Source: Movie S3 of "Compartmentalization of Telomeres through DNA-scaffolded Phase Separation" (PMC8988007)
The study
The authors ask what physical state human telomeres and their shelterin proteins (including TRF1 and TRF2) are in, using live-cell imaging, light-controlled protein binding and purified proteins.

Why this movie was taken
It is a control for an optogenetic tool meant to bring telomeres into contact. In the main version FUSN is fused to TRF1 itself; here TRF1 carries iLID instead (iLID-miRFP-TRF1, marking telomeres), and FUSN is on a separate protein (FUSN-mCherry-sspB). Blue light makes iLID bind sspB; the binding reverses without it. Methods for this version: one circular region lit for 3 min, then 15-30 min without blue light; when light goes on or off in this file is not stated. One panel, spinning disk confocal, living human cell, probably U2OS (not stated for this movie). Magenta is probably miRFP-TRF1; mCherry may be shown in another colour (no key). Printed clock 0-239 sec over 240 frames; the methods suggest 5 s per frame, so the clock may be counting frames. Scale bar 10 µm.

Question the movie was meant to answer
When FUSN is not fused to TRF1, do the number, position, size or brightness of the marked spots change over the light protocol, and how?

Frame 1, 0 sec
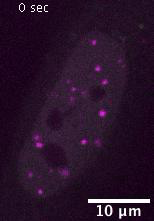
A single interphase nucleus holds chromosome ends scattered through its chromatin, each marked by iLID-miRFP-TRF1. TRF1 binds double-stranded TTAGGG repeats as a dimer, so long repeat arrays collect many copies and shine above the unbound pool. About fifteen to twenty foci of very unequal brightness are visible. That is far fewer than a human cell's 92 or more telomeres, as expected from one optical section. The inequality probably reflects focal depth and repeat length, which varies widely if these are U2OS cells, and a bright focus could already be a small cluster.

The foci lie in the nucleoplasm, some beside dark, probably nucleolar, compartments that exclude the label. Two touch near the nuclear edge without being one spot, so proximity alone has not merged them at this moment. The faint nucleoplasmic haze is probably unbound TRF1, FUSN-mCherry-sspB or both; without a channel key I cannot separate them.

Blue light should let iLID capture sspB, carrying FUSN, a disordered, self-associating domain, onto telomeres. The test is whether FUSN recruited this way makes telomeres brighten, grow or coalesce, and whether that reverses in the dark. This frame shows discrete telomeres with no obvious FUSN condensates, consistent with a state before activation, though the light timing is unstated.

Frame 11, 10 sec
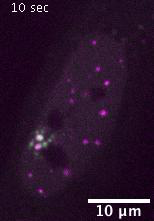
Blue light has evidently switched on in a small region at the nuclear edge. Between clock 3 and 5 sec, iLID-TRF1 there starts capturing sspB, and FUSN builds up on the two neighbouring telomeres. Their mixed signal now fits FUSN-mCherry-sspB overlapping miRFP-TRF1, while telomeres elsewhere gain no clear FUSN signal, so activation is local.

By clock 6 sec, small puncta also surround the pair where no foci were visible before. They carry FUSN and TRF1 signals in similar amounts from the moment they appear, and shift toward FUSN by 10 sec. Freely diffusing iLID-TRF1 probably captures sspB too, and these complexes condense through FUSN without needing a telomere. Seeding on telomeres too faint to see beforehand, or some bleed-through between channels, cannot be excluded.

The upper telomere, initially the dimmer, becomes the brighter and rounder, and its TRF1 signal roughly doubles along with the FUSN, as if extra iLID-TRF1 were collecting around its DNA. The pair remains separate. The nucleoplasmic FUSN haze falls by about 7%, more than the TRF1 haze, perhaps because FUSN is drawn into the lit region.

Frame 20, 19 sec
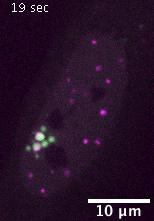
The lit patch is coarsening: its FUSN-rich condensates become fewer, larger and rounder while total FUSN there nearly doubles. Two faint puncta beside the upper telomere give way to one by about clock 12 sec, as do two on the outer side of the lower telomere, and the pair on the nucleolus-facing side becomes one brighter punctum by 18 sec. Coalescence is the likeliest route, though ripening or focus drift could contribute. The growing puncta gain FUSN faster than TRF1, so FUSN self-association probably adds material beyond the iLID-TRF1 that seeded them.

Both telomeres also swell. The lower one, dominated by TRF1 at 10 sec, takes on more FUSN signal, probably as captured FUSN self-associates and retains further iLID–sspB complexes around the repeat DNA. As their coats grow, the two bodies move apart, from about 1.3 µm between centres before FUSN arrived to between 1.7 and 2.1 µm at 19 sec. The expanding coats probably push the repeat arrays outward, and chromatin tethering may keep the bodies from merging.

Telomeres outside the patch stay small and gain no evident FUSN, so activation remains local. FUSN does not need to be fused to TRF1 to enlarge telomeric foci.

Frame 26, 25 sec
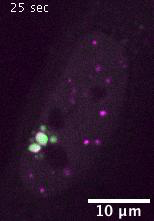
Telomere-associated condensates are now growing by swallowing their satellite droplets, which is direct evidence of liquid-like behaviour. The FUSN-rich droplet between the two telomeres touches the upper one at clock 20 sec, forms one elongated body with it by 21 sec, and relaxes to nearly round by 25 sec. The lower telomere gains about 40% more FUSN in a single step at 22 sec, perhaps from a droplet above or below the plane or from brief contact with its neighbour, then takes in the droplet on its outer side around 24–25 sec and is still oval. Surface tension probably drives the rounding; if each count is 5 s, relaxation takes roughly 20 s, slow enough to suggest a viscous material or resistance from chromatin.

Each merged body keeps a TRF1-richer side and a FUSN-richer side, and the TRF1-rich sides of the two bodies face away from each other, about 2 µm apart. Repeat DNA may hold TRF1 near the outer margins while FUSN–sspB dominates the added material, although motion between channel exposures could exaggerate this.

The two telomeric bodies lie side by side but remain distinct, supporting the idea that droplets fuse more readily than chromatin-tethered telomeres. Telomeres elsewhere still recruit no evident FUSN.

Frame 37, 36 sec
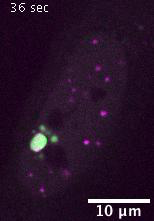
The two telomere-associated condensates fuse, so FUSN recruited through light-induced binding is enough to join the coats around two telomeres. They are still distinct at clock 27–28 sec, share one elongated body by 29 sec, and shorten into a smooth oval by about 31 sec. Surface tension probably pulls them together within two or three counts.

The rounding then stops: the body stays about a third longer than wide, roughly 3.0 by 2.2 µm, to 36 sec. A free liquid drop should go on to become a sphere, so something probably holds it open, most simply two chromatin-anchored repeat arrays at its ends. TRF1 signal is indeed strongest at the lower end and along the upper edge, about 2 µm apart, so the arrays probably remain separate inside a shared condensate; near-saturated FUSN signal prevents a firm reading. Chromatin tethering may have delayed this merger but did not prevent it, and in simulations of nucleoli the chromatin network likewise slows coalescence [PMC8613291].

Nearby FUSN-rich droplets stay separate, including the one facing the nucleolus, so proximity alone does not ensure fusion. FUSN in the patch stops increasing at about 33–34 sec. Distant telomeres remain small, without evident FUSN.

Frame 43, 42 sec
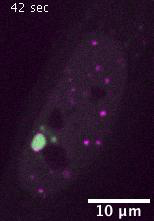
The FUSN condensates have begun to dissolve, most likely because blue light has gone off and iLID is releasing sspB. From about clock 37 sec all of them fade together, and by 42 sec the satellite facing the nucleolus is small and greyish, having lost FUSN signal faster than TRF1 signal, while the faint droplet below the merged body has lost half its FUSN. If each count is 5 s, the lit period lasted a little over two and a half minutes, close to the three in the methods.

The merged telomeric condensate loses about 30% of its FUSN over this interval, against roughly half for the satellites, and shrinks slightly more in width than in length. Small droplets have more surface per volume, which could explain the difference; repeat DNA holding TRF1 in the larger body may add to it. TRF1 stands out at its lower end, probably one telomere's DNA reappearing as the coat thins. A weaker TRF1 maximum lies near the opposite end, about 1.9 µm away, and may be the other telomere.

Distant telomeres stay bright, arguing against focus loss. The nucleoplasmic FUSN haze rises slightly, consistent with released protein dispersing.

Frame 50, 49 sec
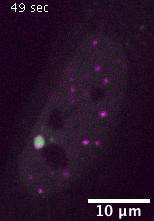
The condensate around the two telomeres is dissolving steadily as a single body, consistent with iLID continuing to release sspB in the dark. It shrinks from roughly 2.3 by 2.9 µm to 1.7 by 2.2 µm, which would mean losing over half its volume if it is ellipsoidal, and it does not split. Its FUSN signal is highest in the middle, while TRF1 is relatively richer at both ends, above and especially below. The two TRF1-rich ends come closer, from about 1.9 µm to about 1.4 µm apart. The likeliest reading is that they are the two repeat arrays, riding at the surface of the shrinking droplet, which draws them together. The upper end is faint and image compression blurs the two signals, so this is probable rather than certain.

The satellite droplets outside it nearly vanish, the upper one by about clock 47 sec and the nucleolus-facing one leaving only a faint trace. Neither leaves a distinct TRF1 focus, which favours the reading that they condensed without a telomere, though a very faint telomere could be missed. Distant telomeres keep their places.

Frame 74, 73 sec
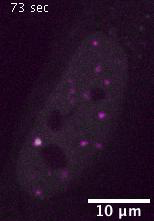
FUSN keeps leaving the merged condensate in the dark, and the shrinking body brings the two telomeres together. The TRF1-rich ends, still about 1.3 µm apart at clock 49 sec, close to roughly 0.7 µm by 57 sec and can no longer be told apart from about 59 sec. Surface tension of a shrinking droplet with a telomere at either end would pull them in this way, and in one cell of the version with FUSN fused to TRF1 (Movie S2) two TRF1 foci are drawn into one just so. The sharp TRF1 band along the lower edge is partly a compression effect, which makes the last distances approximate.

The body shrinks from roughly 1.7 by 2.2 µm to little more than 1 µm, quickly until about 61 sec and then slowly. The FUSN-dominated centre is lost by about 57 sec, and by 73 sec the whole focus has shifted toward TRF1, with only about 5% of the peak FUSN left. Incomplete iLID reversion or FUSN self-association could retain that remainder.

The last satellite trace disappears by about 57 sec without leaving a TRF1 focus. Distant telomeres keep their arrangement but have lost about a quarter of their TRF1 signal since the start, mostly through bleaching or focal drift.

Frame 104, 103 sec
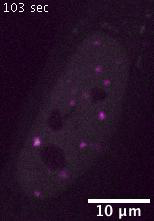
The two-telomere focus keeps shedding FUSN in the dark, but it is now in a slow final phase. FUSN falls from about 5% of its peak at clock 73 sec to under 3% at 103 sec, and the mixed signal shifts gradually toward TRF1, with the edges turning first. If each count is 5 s, the first phase of loss had a time constant of roughly 40 s and this one of four to five minutes. A few complexes may persist because iLID keeps some affinity for sspB in the dark: 4.7 µM against 0.13 µM in light for one sspB variant [PMC8239496], though the variant used here is not stated. FUSN self-association could also slow the last escape.

The focus stays compact and close to round, about 1 µm wide and little longer. Single frames look irregular, but the outline averaged over many frames is no more elongated than that of unlit telomeres. The two repeat arrays must therefore lie within a few tenths of a micrometre of each other, or one above the other.

Distant telomeres keep their layout. Faint ones come and go, including the dim partner of a pair, probably by crossing the focal plane.

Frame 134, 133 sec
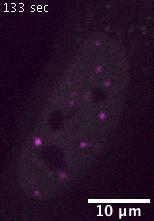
The focus holding the two telomeres goes on losing FUSN slowly, from under 3% of its peak at clock 103 sec to a little over 1% at 133 sec. Its signal flickers between mixed and TRF1-dominated, so single moments mislead; averaged over the interval it still carries slightly more FUSN per TRF1 than most telomeres that were never lit. Almost all the FUSN has left, roughly eight minutes into darkness if each count is 5 s, and what remains leaves without any abrupt step, as expected from slow escape of a few retained complexes.

The telomeres still do not visibly part. One compact focus, about 1 µm across, stays brighter than its distant counterparts. Its TRF1 signal is still three quarters or more of what the two telomeres had together at the start, while unlit telomeres have fallen to about 60%, so it is bright enough to contain both arrays. FUSN recruitment therefore reverses well before any separation is seen. Slow chromatin motion or residual TRF1-based contact could keep them close, although one array may simply lie above the other.

Distant telomeres hold their layout, and the dim ones only flicker.

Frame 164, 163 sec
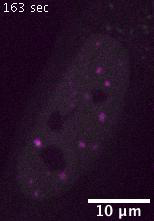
The former two-telomere condensate nears its dark-state endpoint: one compact, TRF1-rich focus with a trace of FUSN that halves again, from a little over 1% of its peak at clock 133 sec to about 0.6% at 163 sec. By the end of the interval its FUSN signal relative to TRF1 is within the range of unlit telomeres. What is left lies on the lower, nucleolus-facing side, about 0.15 µm from the TRF1 centre. Unlit telomeres show on average about half that offset, so a mismatch between channels or background near the nucleolus explains part of it. If a true remnant exists, it has lasted about ten minutes in darkness if each count is 5 s, held perhaps by FUSN self-association or the weak dark-state binding of iLID.

The telomeres show no resolved separation; the focus is about 1.0 by 0.9 µm, only slightly elongated, and its drift of about 0.1 µm resembles that of unlit telomeres. Distant telomeres brighten or fade singly, as when chromatin carries them through the focal plane, with no sign of FUSN recruitment.

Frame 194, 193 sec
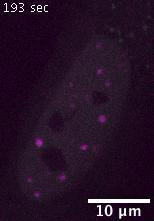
The formerly lit focus reaches its dark-state plateau as the last detectable FUSN goes, from about 0.6% of its peak at clock 163 sec to about 0.2% at 193 sec. Its FUSN signal relative to TRF1 is now the same as that of unlit telomeres, so the faint paler tint on its nucleolus-facing side no longer needs retained FUSN to explain it. If each count is 5 s, darkness has lasted about thirteen minutes: most FUSN left within two, and a small fraction took the rest.

The focus never resolves into two telomeres. Averaged over the interval it is about 1.15 by 0.95 µm, slightly longer than before along roughly the line on which the two telomeres first lay. Loosening of the pair could do this, but a similarly bright unlit telomere also widens a little, so focus could too.

One unlit telomere near the upper nucleolus fades steadily while others hold or sharpen, fitting chromatin motion through the focal plane better than uniform bleaching over this interval. Unlit telomeres shift by about 0.25–0.45 µm, largely together as the nucleus drifts, and still do not coalesce.

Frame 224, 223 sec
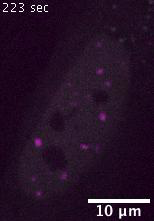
The formerly lit telomere pair stays at its dark-state plateau: a single TRF1-rich focus with no more FUSN signal than unlit telomeres, about fifteen minutes after light-off if each count is 5 s. Its faint paler side persists, but with no excess over the background ratio it may be only channel offset or nucleoplasm.

The outline varies between round and oval from frame to frame, yet the average is now clearly oval, about 1.3 by 1.0 µm, where it had been about 1.0 µm long in earlier dark-state intervals. Unlit telomeres lengthen by 0.1 µm at most. The long axis keeps one direction, within about 15 degrees of the line joining the two original telomeres, which argues against free turning. The two TRF1-coated arrays are probably beginning to ease apart as chromatin relaxes, although no gap opens and a change of focus could contribute. Contact has outlasted the FUSN coat in any case, perhaps because chromatin moves slowly or TRF1-coated arrays still adhere.

The brighter unlit telomeres shift by about 0.1–0.35 µm, mostly in a common direction, so nuclear drift explains much of it; none visibly coalesce.

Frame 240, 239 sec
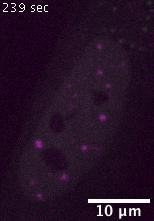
The system ends at its dark-state plateau. The telomeres that fused their FUSN coats remain one TRF1-rich focus, slightly oval at about 1.3 by 1.0–1.1 µm, roughly seventeen minutes after light-off if each count is 5 s. Its FUSN signal relative to TRF1 matches unlit telomeres, so no retained FUSN can be claimed. Its TRF1 signal is still about two thirds or more of the starting pair's, while unlit telomeres keep a little over half, so it very probably contains both arrays.

Most foci shift about 0.1–0.3 µm in the same direction, the formerly lit one included, so slow nuclear drift explains much of this movement. The topmost telomere sharpens while its neighbour fades, fitting a change in focal depth.

Across the movie, FUSN brought in through iLID–sspB is enough to swell telomeric foci, form extra droplets, fuse the coats of two neighbours and, as the shared droplet dissolves, draw the two together. The FUSN recruitment reverses fully; the closeness does not, apart from a slight late elongation, which probably reflects slow chromatin motion or residual TRF1 contact. With only one lit pair, already adjacent at the start, the movie cannot show whether FUSN pulls distant telomeres together.

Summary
TRF1 gathers on telomeric repeat DNA, and light-activated iLID captures sspB, which carries the self-associating FUSN. At clock 0 telomeres are small, separate foci, two of them adjacent near the nuclear edge, about 1.3 µm apart. From about 4–5 sec, soon after light-on, FUSN accumulates on this pair and in satellite droplets that also contain TRF1 signal from the start. The droplets coarsen, the two telomeric bodies swell and spread to about 2 µm apart, and their coats absorb some droplets (20–25 sec). The coats then fuse at about 29 sec, which is liquid-like, but the merged body stays oval, with TRF1 richest at its ends. From about 37 sec, probably after light-off, everything loses FUSN: half is gone by 44 sec, 90% by 61 sec and about 99% by 148 sec. As the body shrinks, its two TRF1-rich ends close from about 1.9 µm (42 sec) to one unresolved focus (about 59 sec). That focus remains single at 239 sec, slightly elongated after about 195 sec. Unlit telomeres recruit no evident FUSN and do not coalesce. If each count is 5 s, as printed in the companion Movie S2, whose droplets lose half their FUSN in a similar number of frames, light lasted a little over two and a half minutes and darkness about seventeen.

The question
Yes, for the one lit pair. With FUSN on a separate protein, the lit telomeres gain FUSN, swell, move apart slightly and fuse their coats (compare 0, 25 and 29–36 sec), then are drawn together as the coat dissolves (42–59 sec). Extra droplets raise the spot count temporarily and vanish by about 57 sec. FUSN returns to the level of unlit telomeres by about 163–193 sec, but the two original foci remain one through 239 sec, with TRF1 signal (about 0.7 of the starting pair, against 0.55–0.6 in unlit telomeres) that fits both arrays. Unlit foci show drift, focus fluctuation and an average loss of about 40% of their TRF1 signal, mostly bleaching. So FUSN need not be fused to TRF1. The limits are one already adjacent pair, one optical section, saturated FUSN signal near its peak, compression that blurs the two signals, and inferred light timing; the movie cannot show whether distant telomeres are pulled together.

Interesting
1. The dissolving droplet appears to reel in the two telomeres, and they stay together after it is gone. In one cell of the FUSN–TRF1 version (Movie S2, left) two TRF1 foci also end as one, while in the other (right) they stay resolved, so the outcome varies between cells. Fairly sure that both telomeres are in the final focus, moderately sure of the pulling, and unsure whether the late elongation is the start of separation. Z-stacks, longer darkness and differently labelled chromosome ends would test this.

2. Satellite droplets contain TRF1 signal from the start, yet no TRF1 focus is found at their sites before light or after they dissolve, so unbound iLID-TRF1 may nucleate FUSN without telomeric DNA. Moderately sure; faint telomeres or bleed-through remain possible. A DNA-binding-deficient iLID-TRF1, or an independent telomeric DNA label, would test it.

3. The nucleoplasmic FUSN haze falls by about 16% by 34 sec and is nearly restored by about 54 sec, far from the lit spot as well as near it, mirroring the condensate; the TRF1 haze falls but barely recovers, as bleaching would do. A small lit region thus seems to drain FUSN from the whole nucleus, which may limit condensate growth. Fairly sure of the change, less sure of the limit. Lit regions of different sizes and an sspB-mCherry control lacking FUSN would test it.

